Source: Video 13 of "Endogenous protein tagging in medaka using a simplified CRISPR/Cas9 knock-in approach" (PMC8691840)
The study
The authors insert fluorescent protein sequences into medaka (Oryzias latipes) genes, so that the proteins are tagged at their own loci, and make initial descriptions of the resulting fish lines.

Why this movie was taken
It is part of testing the mScarlet-pcna line as a possible cell cycle reporter. Pcna is a nuclear protein involved in DNA replication. Skin epithelial cells in the mid-trunk of a living, anaesthetised embryo (stage 39-40) were filmed by confocal microscopy. Left panel: mScarlet-Pcna signal in grey; the yellow circle marks the tracked nucleus, where the signal was measured. Middle panel: histogram of pixel intensities within that nucleus (intensity on the horizontal axis, pixel count on the vertical axis, which stops at 400). Right panel: width of that distribution, drawn as a line over time in minutes. The printed clock is in hours:minutes, from 00:00 to 20:30, with about 10 min between time points (estimated from the frame count). Scale bar 15 µm.

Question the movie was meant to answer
How do the brightness and distribution of tagged Pcna within one nucleus change over time, and can the width of the intensity distribution help tell cell cycle phases apart?

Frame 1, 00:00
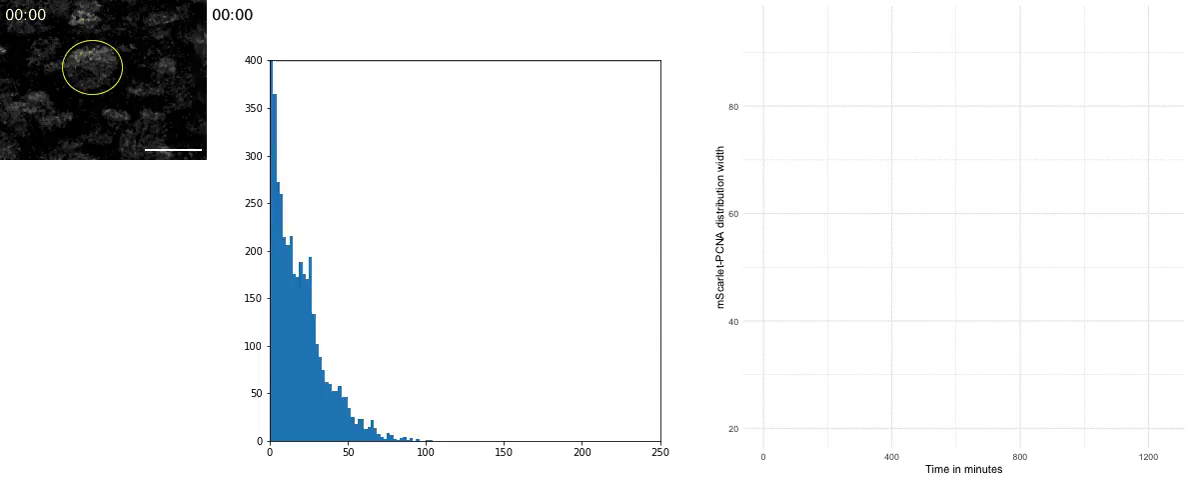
The cells here are skin epithelial cells on the trunk of a living medaka embryo near hatching, an epithelium that still divides as the fish grows. Each makes Pcna from its own locus fused to mScarlet, so brightness reports how much Pcna the nucleus holds and texture reports where it sits. Pcna is a ring-shaped clamp that is loaded onto DNA and holds polymerases on the template. From work in other cells, Pcna is fairly even and often low in G1, gathers into bright replication foci in S phase, becomes even again in G2, and spreads through the cell when the nuclear envelope breaks down in mitosis. Foci beside dimmer nucleoplasm should widen the range of pixel intensities, which is what the experiment tests.

At the start the tracked nucleus holds little Pcna, spread in a faint, grainy way without distinct foci, and its neighbours are similarly dim. Most pixels lie below about 30, with a thin tail to about 100; some of the near-zero ones are probably background inside the circle. The cell is therefore probably in G1 or in an early S phase whose foci are too fine to see here; in human cells too, the first small foci are hard to identify at low resolution (PMC5464964). The study's own phase-labelled version of this recording scores the cell as S phase already, but one dim frame cannot show that. The width trace has no points yet.

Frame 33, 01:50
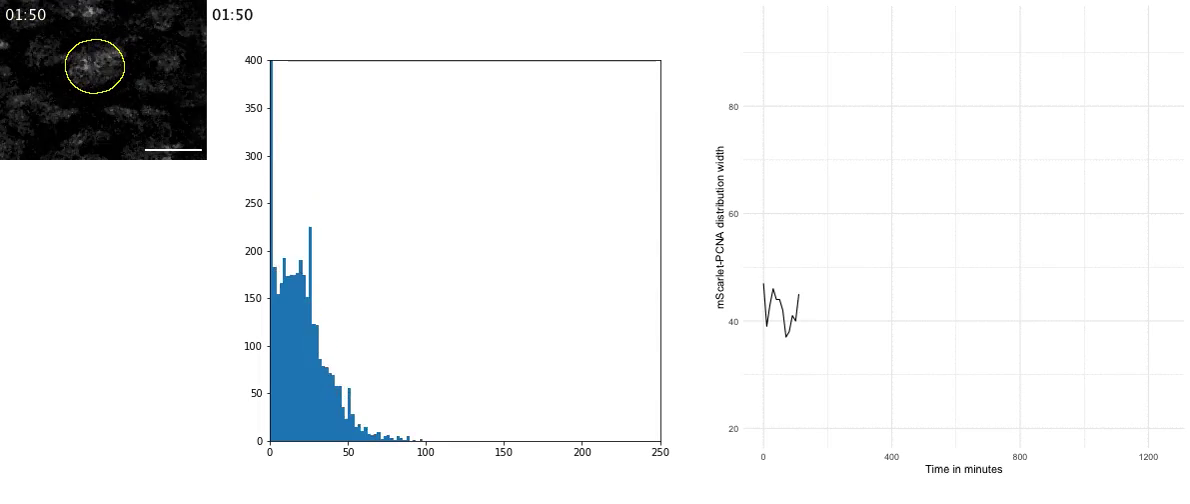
The cell shows no sign of coarse replication foci for nearly two hours, with its nucleus intact and its Pcna pool low. Most pixels remain below about 30 and the tail still ends near 90 to 100. The amount of Pcna signal is not quite steady: it falls by nearly a third between 00:30 and 01:20 and has hardly recovered by 01:50, while the neighbours fade less. A few slightly brighter specks at 01:50 are little stronger than the grain, so they are not good evidence that Pcna is loading onto replicating DNA.

The width trace now shows a baseline, wandering between about 37 and 47 with no lasting trend. In so dim a nucleus, much of that is probably detector noise and small changes of focus, and the recurring spikes near 25 and 50 probably come from the detector too. A clear S-phase signal would have to rise above this range. The lack of foci fits G1, but also an early S phase too fine to resolve, and a G2 cell with little Pcna could look similar until it divides.

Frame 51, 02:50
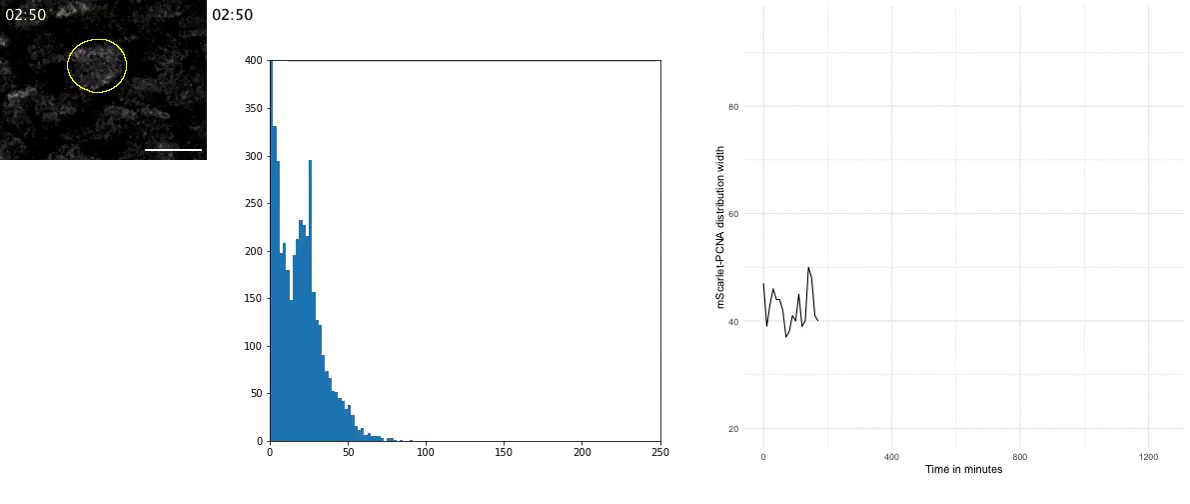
The cell has still not entered a recognisable S phase: its Pcna pool stays low and its nucleus intact, with no lasting replication foci. Around 02:20 to 02:30 the nucleus looks slightly brighter and grainier, and the width climbs to about 50, but by 02:50 the Pcna is faint and even again and the width is back to about 40.

Replication in animal cells usually takes hours, and Pcna foci persist and change pattern over that time, so a rise lost within about 20 minutes is unlikely to be S phase starting. More probably the nucleus shifted slightly through the focal plane, or noise varied, although a brief real fluctuation in Pcna cannot be excluded. The quiet range is therefore wider than I gave it, about 37 to 50, and a useful S-phase signal must both exceed that range and last. G1 or an early S phase with unresolved foci fits best, with G2 still possible.

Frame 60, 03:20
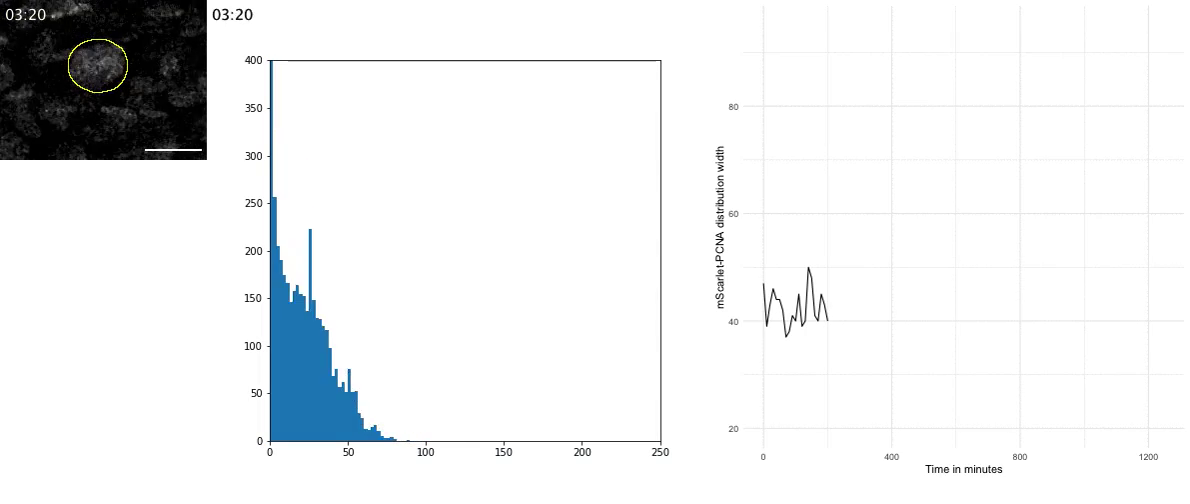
The cell remains in its quiet state: its nucleus is intact, no lasting replication foci appear, and the width goes from about 40 to 45 and back to 40, within the earlier range. The one difference is in brightness. At 03:20 the nucleus is about a fifth brighter than at 02:50, and more of its pixels lie between about 30 and 60, although the brightest still end near 80 to 90.

This could be an early build-up of Pcna, which in other cells can precede or accompany the start of replication. But similar fluctuations have already come and gone, so a slight change in focus explains it as well. The unchanged width beside more mid-intensity pixels also suggests that this measure does not simply follow how much Pcna the nucleus holds. G1 or an early S phase without visible foci remains likeliest, with G2 not excluded.

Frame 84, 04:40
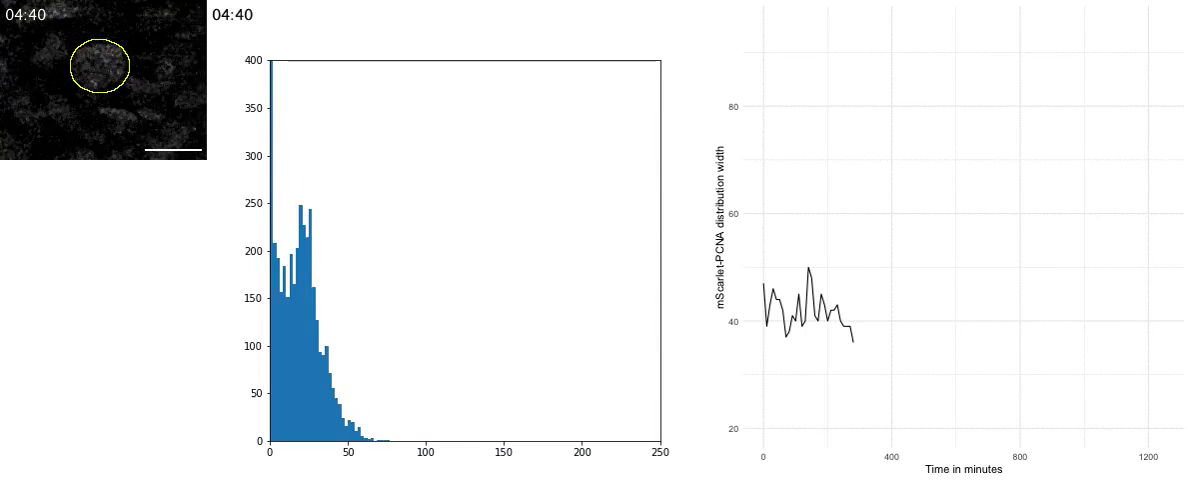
The cell's nucleus becomes dimmer as a whole, rather than rearranging its Pcna: its mean signal falls by about 30 percent between 03:30 and 04:40, while the neighbours lose only about a tenth. From about 04:00, more pixels collect between about 18 and 28, while those above about 40 become fewer and the brightest now end near 65 to 75. That is just what lowering every pixel by the same factor would give, since the former middle range slides down into this group. The grain stays in proportion to the brightness, so Pcna is no more evenly spread than before.

The width slips from about 43 through a plateau near 39 to 36 at 04:40, just below its earlier minimum, and so follows the falling brightness here. The possible early build-up of Pcna at 03:20 has therefore not continued. The loss could be real, or this nucleus could have shifted slightly in depth; general bleaching would have dimmed the neighbours equally. Without foci, G1, early S and G2 still cannot be separated.

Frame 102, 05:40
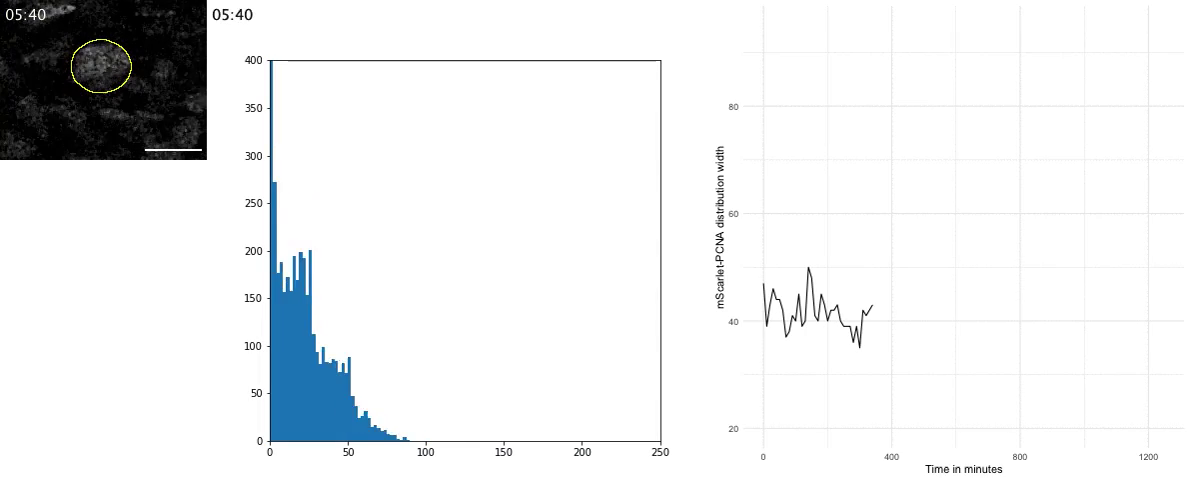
The cell's Pcna signal stays low until about 05:30, then rises by about a fifth in ten minutes, so that by 05:40 the nucleus is as bright as at 03:30. The width reaches its lowest value so far, about 35, at 05:00; by 05:10 it is back at 42, and it then holds at 41 to 43. The group of pixels near 18 to 28 flattens, and the tail lengthens again to nearly 90, the reverse of the dimming up to 04:40. The quiet range is now about 35 to 50.

At 05:40 more pixels lie between about 30 and 50, much as at 03:20, while the neighbours have not brightened. Pcna could be building up, as it does in other cells around the start of replication, but this is one time point, it could also be a small shift of this nucleus in depth, and no distinct foci have formed. Only a sustained rise would argue for approaching or progressing S phase.

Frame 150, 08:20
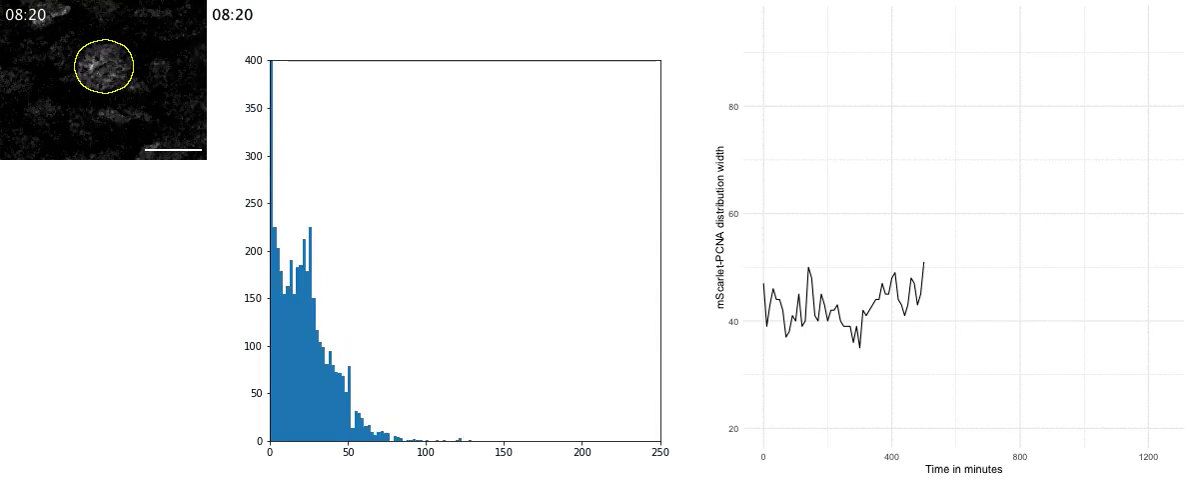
The cell builds up Pcna in its nucleus, the first change in amount that lasts for hours. The mean signal rises by about half between 05:00 and 06:40 and, despite a dip at 08:00, averages about a third above its level at 04:00 to 05:30. Neighbouring nuclei do not brighten with it and keep fading, so brighter illumination or a general focal shift does not explain the rise; a change in depth of this nucleus alone remains possible. The pixels move upward together and the grain stays in proportion, so the cell is gaining Pcna rather than gathering it into foci.

In human cells, tagged endogenous Pcna stays low for 8 to 10 hours after mitosis and then climbs to about twice that level, and the start of the climb is used to mark S-phase entry (PMC5464964). This cell may therefore be entering S phase, or be in an S phase with foci too fine to see.

The width largely follows the brightness, rising from 35 to 49 near 06:50 and falling to 41 at 07:20. It ends at 51 as a small bright patch appears toward one side of the nucleus at 08:20, with a few pixels at 90 to 128. That patch was not evident ten minutes earlier, so one time point does not make it a replication focus.

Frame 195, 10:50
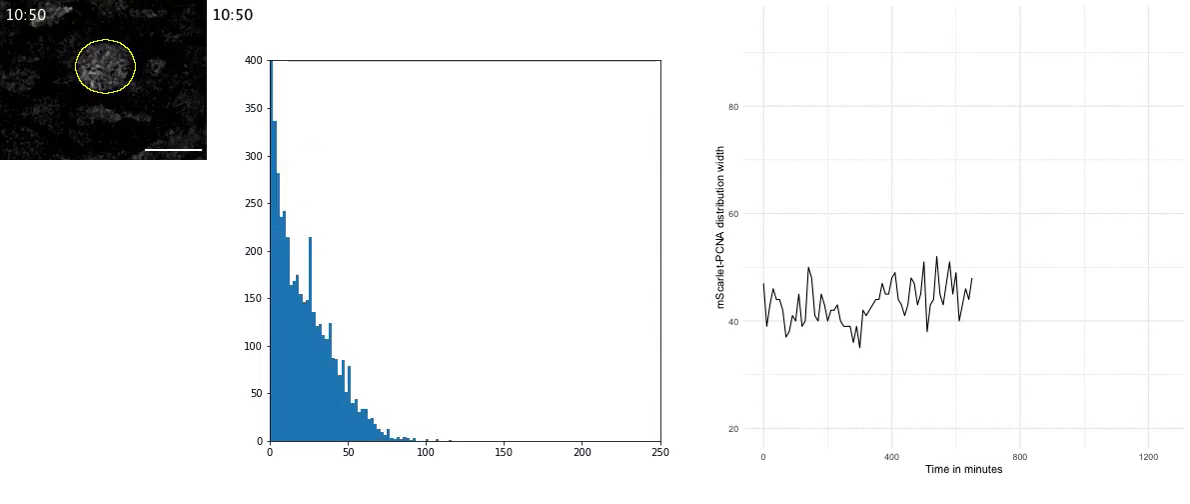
The cell keeps its raised Pcna pool but does not go on to an obvious S phase with coarse foci: its nucleus stays intact, and the patch at 08:20 does not develop into a lasting set. The mean signal swings between about 37 and 51 but averages about a fifth above that of 04:00 to 05:30, while the neighbours have faded further. Faint bright specks recur until about 09:30, one seeming to hold its place from 09:00 to 09:20, but by 10:50 Pcna is spread in a fine grain and the few pixels beyond 100 are no more than stragglers.

The width falls from 51 to 38 in a single time point, then swings between about 40 and 52. Replication sites are unlikely to disassemble and re-form that fast across a nucleus, and the width tends to rise and fall with brightness, so focus or noise probably drives the swings. Holding its Pcna while neighbours fade suggests that the cell is still making it, as cells do around and during S phase. In the study's companion recording of a non-dividing cell, scored as G1, Pcna signal instead declines by about half over a similar time. The drop at 10:10 keeps this tentative, and G2 is still not excluded.

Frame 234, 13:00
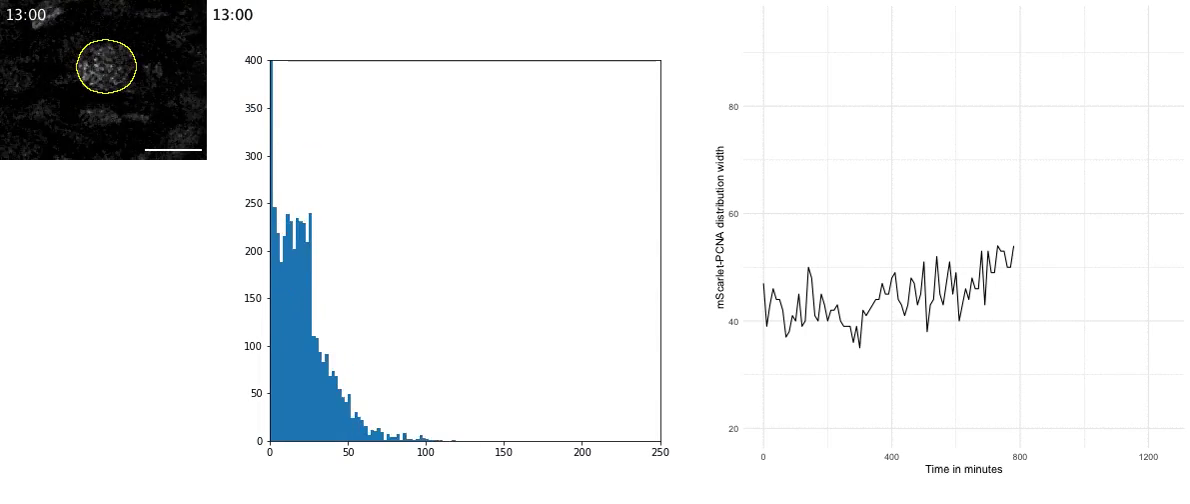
The cell is probably now loading Pcna at lasting replication sites. After a last dip to 43 at 11:30, the width stays between about 49 and 54 through 13:00, some 80 minutes at or just above the top of the quiet range. Small bright specks stand out at 12:10 and at 13:00, against a nucleoplasm that remains dim. From about 11:40 the fine pattern of bright and dark spots also carries over from one time point to the next more strongly than before, as expected of sites fixed on DNA and not of random noise.

The mean signal does not rise, so the wider distribution no longer follows brightness. By 13:00 more pixels sit between about 10 and 26 than at 10:50, fewer between 30 and 60, and a longer tail passes 100, with stray pixels near 140 to 170 around 12:10 to 12:30. A nucleus simply making more Pcna should shift upward as a whole, so this favours redistribution of the pool built up earlier. The rise is only a few units, and a gradual improvement in focus could sharpen the grain too, so the start of replication cannot be timed from it; foci too fine to resolve may have come before.

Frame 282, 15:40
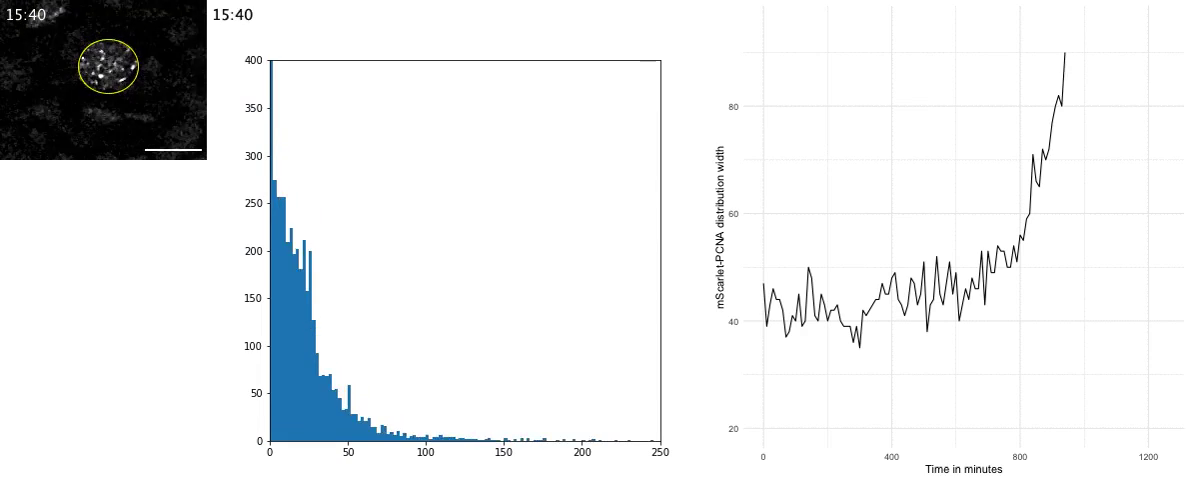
The cell is now clearly in S phase by its Pcna: the protein is concentrating into bright replication foci, where many clamps probably sit on DNA in clusters of active forks. Specks sharpen from about 13:40 and distinct foci stand out by 14:00. About ten are visible in this plane at both 14:40 and 15:40, but they become brighter, some near the nuclear edge, with dim nucleoplasm between them. One elongated focus close to the edge holds its place for over an hour, so it is a fixed site rather than noise.

Most pixels stay below about 30 while the tail extends from about 120 to nearly 245. The mean signal rises only about a tenth, so the main change is local concentration. The width rises from 54 to 60 by 13:50, jumps to 71, and climbs unevenly to 90, far above the quiet range. With neighbours still dim, focus or noise no longer explains this, and a long G2 before it becomes unlikely.

In zebrafish, foci become fewer and larger from early to late S phase, when heterochromatin replicates (PMC4440926), so foci this coarse suggest late S. Some of the earlier grain may therefore have been early S foci too fine to resolve, so the width may mark coarse foci better than S-phase entry.

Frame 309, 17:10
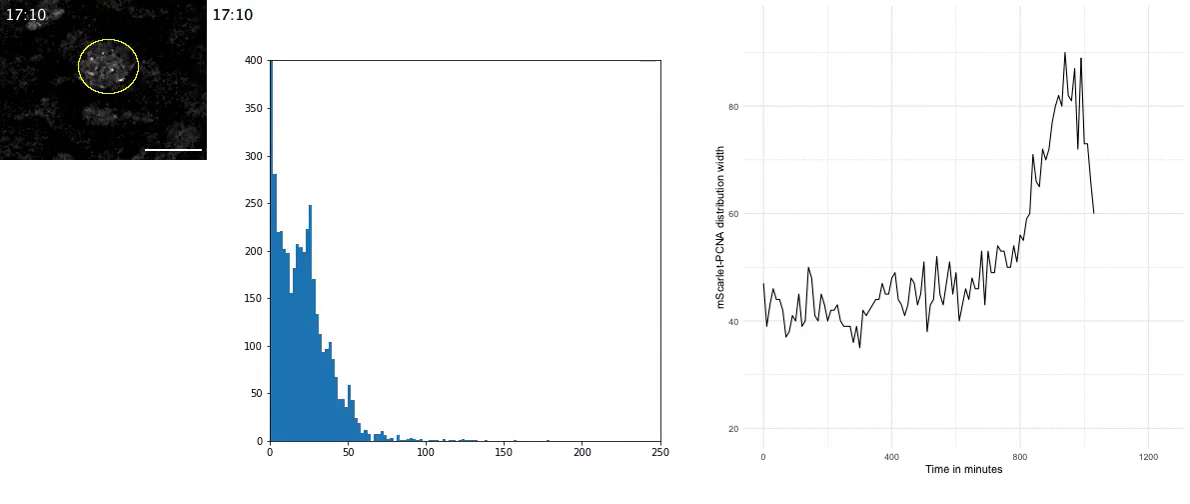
The cell passes the peak of its Pcna clustering and is finishing replication: Pcna is leaving the bright foci and spreading back through an intact nucleus. Large foci persist to about 16:40, then fade and shrink, and by 17:10 only a few small ones stand out from a more even nucleoplasm. The elongated focus at the nuclear edge is among the last, having kept its place throughout. The intensity tail shrinks from nearly 245 to mostly below 135, while more pixels gather near 18 to 28 and 30 to 45. The mean signal barely changes until 17:00, so released clamps joining the free pool explain this better than bleaching or blur; in frog egg extracts an Atad5-containing complex is the main Pcna unloader (PMC10827553).

The width peaks at 90 at 15:40, swings between 72 and 89 until 16:30, then falls to 60. In human cells the maximum width is used to mark the S/G2 transition (PMC5464964), and the study likewise labels this cell S/G2 at 15:40 and G2 from 15:50. If G2 is instead counted from the loss of the last focus, as in work on HeLa cells (PMC3447815), the foci that remain mean late S phase. The peak is thus a convenient landmark, but Pcna stays clustered for more than an hour after it. Because 60 also occurred at 13:50 on the way up, width needs its direction over time to identify a phase.

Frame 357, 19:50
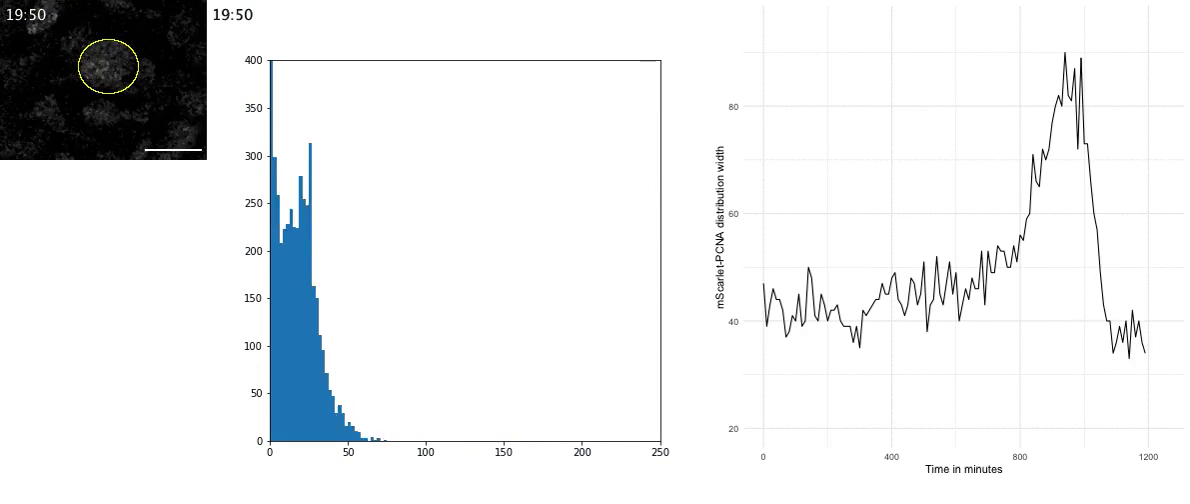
The cell has left S phase and is in G2 by either criterion: its last replication foci are gone and Pcna lies fairly evenly in one intact nucleus. A few small foci remain at 17:30, while more pixels sit between about 30 and 55, as expected if released clamps are joining the free pool. By 18:00 distinct foci have disappeared and few pixels exceed 70. The pattern of spots no longer carries over between time points as it did during replication. The width falls from 60 to 40 by about 17:50, dips to 34, then stays between about 33 and 42.

Foci took nearly three hours to build from 13:00 but about 80 minutes to vanish after 16:30, perhaps because the last regions finish replicating close together. The mean signal also falls by about a quarter between 17:30 and 18:10 and stays lower. The neighbours do not dim with it, so general bleaching is unlikely; some Pcna may be lost after replication, or this nucleus may have shifted in depth.

Nothing here shows mitosis. The post-S range overlaps the lower part of the pre-S range, so width marks S phase with coarse foci, while telling G2 from G1 relies on having watched S phase come first.

